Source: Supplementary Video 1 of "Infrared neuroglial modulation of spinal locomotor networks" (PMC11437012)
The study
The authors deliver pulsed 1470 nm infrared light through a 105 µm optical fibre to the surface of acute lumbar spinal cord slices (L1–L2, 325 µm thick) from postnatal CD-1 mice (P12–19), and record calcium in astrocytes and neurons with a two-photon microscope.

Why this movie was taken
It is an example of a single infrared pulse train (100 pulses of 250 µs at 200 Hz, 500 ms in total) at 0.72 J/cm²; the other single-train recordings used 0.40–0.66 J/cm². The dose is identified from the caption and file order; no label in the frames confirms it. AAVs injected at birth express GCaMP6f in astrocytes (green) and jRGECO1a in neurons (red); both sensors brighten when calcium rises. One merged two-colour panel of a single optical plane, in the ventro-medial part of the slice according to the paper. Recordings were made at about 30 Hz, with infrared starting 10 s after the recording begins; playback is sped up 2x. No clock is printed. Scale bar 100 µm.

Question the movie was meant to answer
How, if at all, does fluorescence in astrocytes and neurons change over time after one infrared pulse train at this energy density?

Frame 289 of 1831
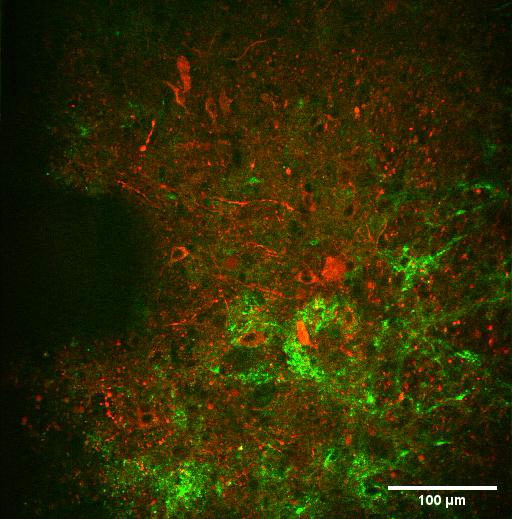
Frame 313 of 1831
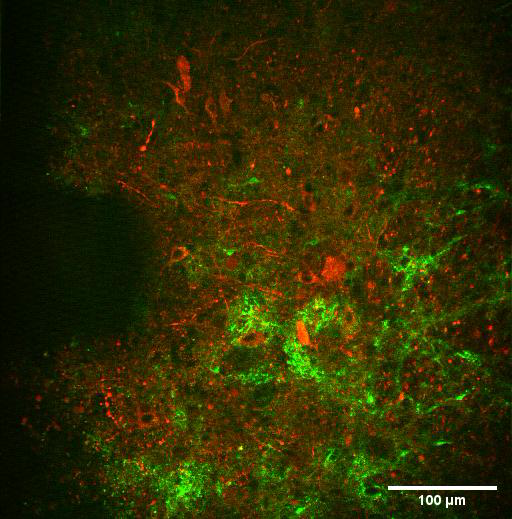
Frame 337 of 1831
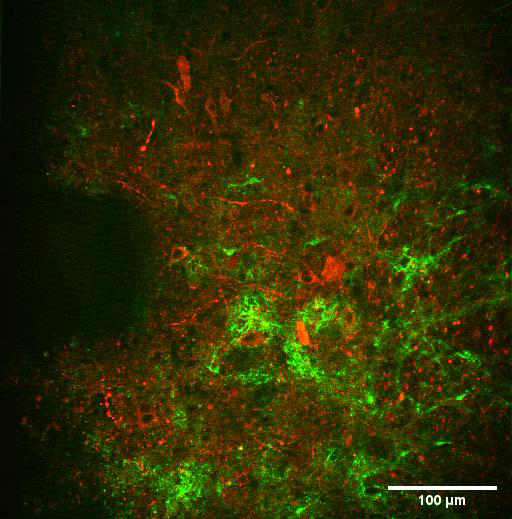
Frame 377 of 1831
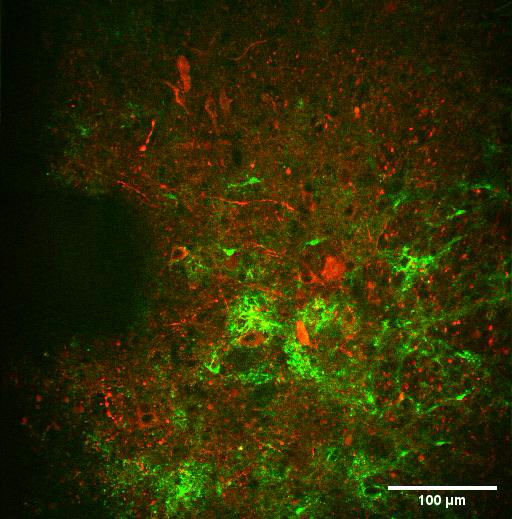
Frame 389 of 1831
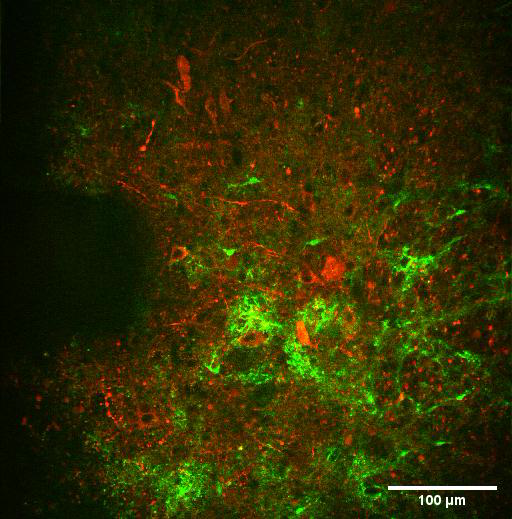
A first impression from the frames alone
Responding astrocytes recover fully at a dose assigned as the damaging one. Frames: GCaMP6f in the capping territory rises within about half a second of the train, is near baseline by frames 473-545 and stays there on average to the end. Somata keep their shape, and jRGECO1a returns to rest without a lasting rise. Background: the dose comes from caption and file order only. The summary reports that this caption describes sustained increase and damage, and that the companion recording of the same slice shows that pattern. Inference: the files may be swapped, or this slice tolerated the dose. Either would change where the threshold between reversible signalling and injury is placed.

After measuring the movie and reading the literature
Two supplementary videos appear to be swapped
The video captioned as showing heat damage at the highest infrared dose shows cells that brighten and recover, and it matches the paper's own figure for the lower dose, while the other video shows the damage, so the two files or their captions were very probably exchanged.

No laser log or metadata was available, so the dose itself is untested. What follows is matching of images and heat signs in two movies of one slice.

The first reader's observation is right. Astrocytes beside the notch brighten after one infrared train, peak at about 1.4 times baseline, and return to within noise by displayed frames 481-561 in 3 of 3 regions measured. They stay there to the end. The neuronal sensor dims briefly and returns, with no lasting rise. No lasting bright patch is visible within the minute recorded.

The companion movie, from the same field at a slightly different plane, does the opposite. In 0 of 3 regions does the signal return. A patch of about 6000 square micrometres stays bright in both colours. That is what the Video 1 caption promises for 0.72 J/cm2, yet it is in the Video 2 file, captioned 0.58.

Figure 3a decides which label is wrong. It is captioned 0.58 J/cm2, and its anatomy is that of the present movie: a crescent astrocyte and a round red soma that look different in the companion. Of 13 responding spots read by eye from its last panel, 12 fall on responses here and 8 in the companion. Conversely, 9 of 10 responses here but only 9 of 22 in the companion have a counterpart in the figure. The overlap arises because several astrocytes respond in both movies, so the anatomy carries much of the weight.

Heat gives a weaker test. Warming dims the red sensor. Raw dips cannot be compared, because the movies are running means of about 100 and 40 frames. Dip area, which averaging preserves, is larger in the companion in 61 of 64 tiles, ratio 1.36; across 24 analysis choices the ratio is 1.21-1.48. The dose ratio is 1.24. The green channel gives no support, because rising calcium masks its dip.

I judge that files or captions were exchanged (95%). Tolerance of the damaging dose is not supported: Figure 3a would need a wrong label, and the lower dose would have to heat more and do the damage. Nothing here moves the stated threshold.

Anyone reading the movies by caption would get safety backwards. Timing should not be read from these frames either, since averaging can advance apparent onsets here by up to about 1.7 s. All seven figures were viewed; Figures 4-7 show seven-train experiments. The nearest independent paper opened, PMC8105372, also reports stable baselines in this dose range, in cortical neurons. What is new is a labelling error.

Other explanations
(a) The slice tolerated 0.72 J/cm2 and was damaged at 0.58: 0.03. For: file order only. Against: Fig. 3a would also need a wrong dose, the lower dose would have done the damage and dimmed the red sensor more in 61 of 64 tiles.
(b) Both recordings at the same or some other dose, differing by plane or accumulated exposure: 0.02. For: plane differs slightly; one slice. Against: red dip ratio 1.21-1.48 and two separately stated doses. Not excluded by metadata.
(c) Recovery only apparent, from averaging, drift or display: rejected as the main account. A 100-frame mean cannot hide a rise lasting over 1300 frames, and the same measure finds the companion's lesion.
(d) Damage appearing after the one-minute recording: untested, and does not bear on file identity.

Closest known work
PMC11437012 (source, opened): Fig. 3a shows the same recording at 0.58 J/cm2. Same: the reversible response is the paper's own result. Different: the supplementary file bears the 0.72 caption. What is left as new is only a labelling error, with no new biology.
PMC8105372 (nearest independent paper, opened in selected passages): mouse cortex in vivo, same 250 us, 200 Hz, 500 ms train at 0.35-0.70 J/cm2, neuronal GCaMP6f; reproducible signals, stable baseline, no damage found up to 0.70. Same: reversible calcium signals at these doses, stable baseline as a damage test. Different: in vivo neurons rather than slice astrocytes.
PMC8010905 and PMC13557455 (search summaries only): nerve INS safety parameters; infrared-evoked calcium in dendritic spines.

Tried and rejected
Displayed dip depths (5.0% vs 12.6%) rejected because the averaging windows differ; red dip area used instead. Green dip area tried and gives no support, being mixed with the calcium rise. The box-shaped dip as a 3.3 s stimulus was rejected by noise autocorrelation and edge noise. My first regions missed the companion's lesion; change maps found it. A pixel correlation with Fig. 3a could not be run because figures are not in the sandbox; hand-read coordinates were used. Saturation is negligible in main. Five searches found no correction notice or independent report of the mismatch.

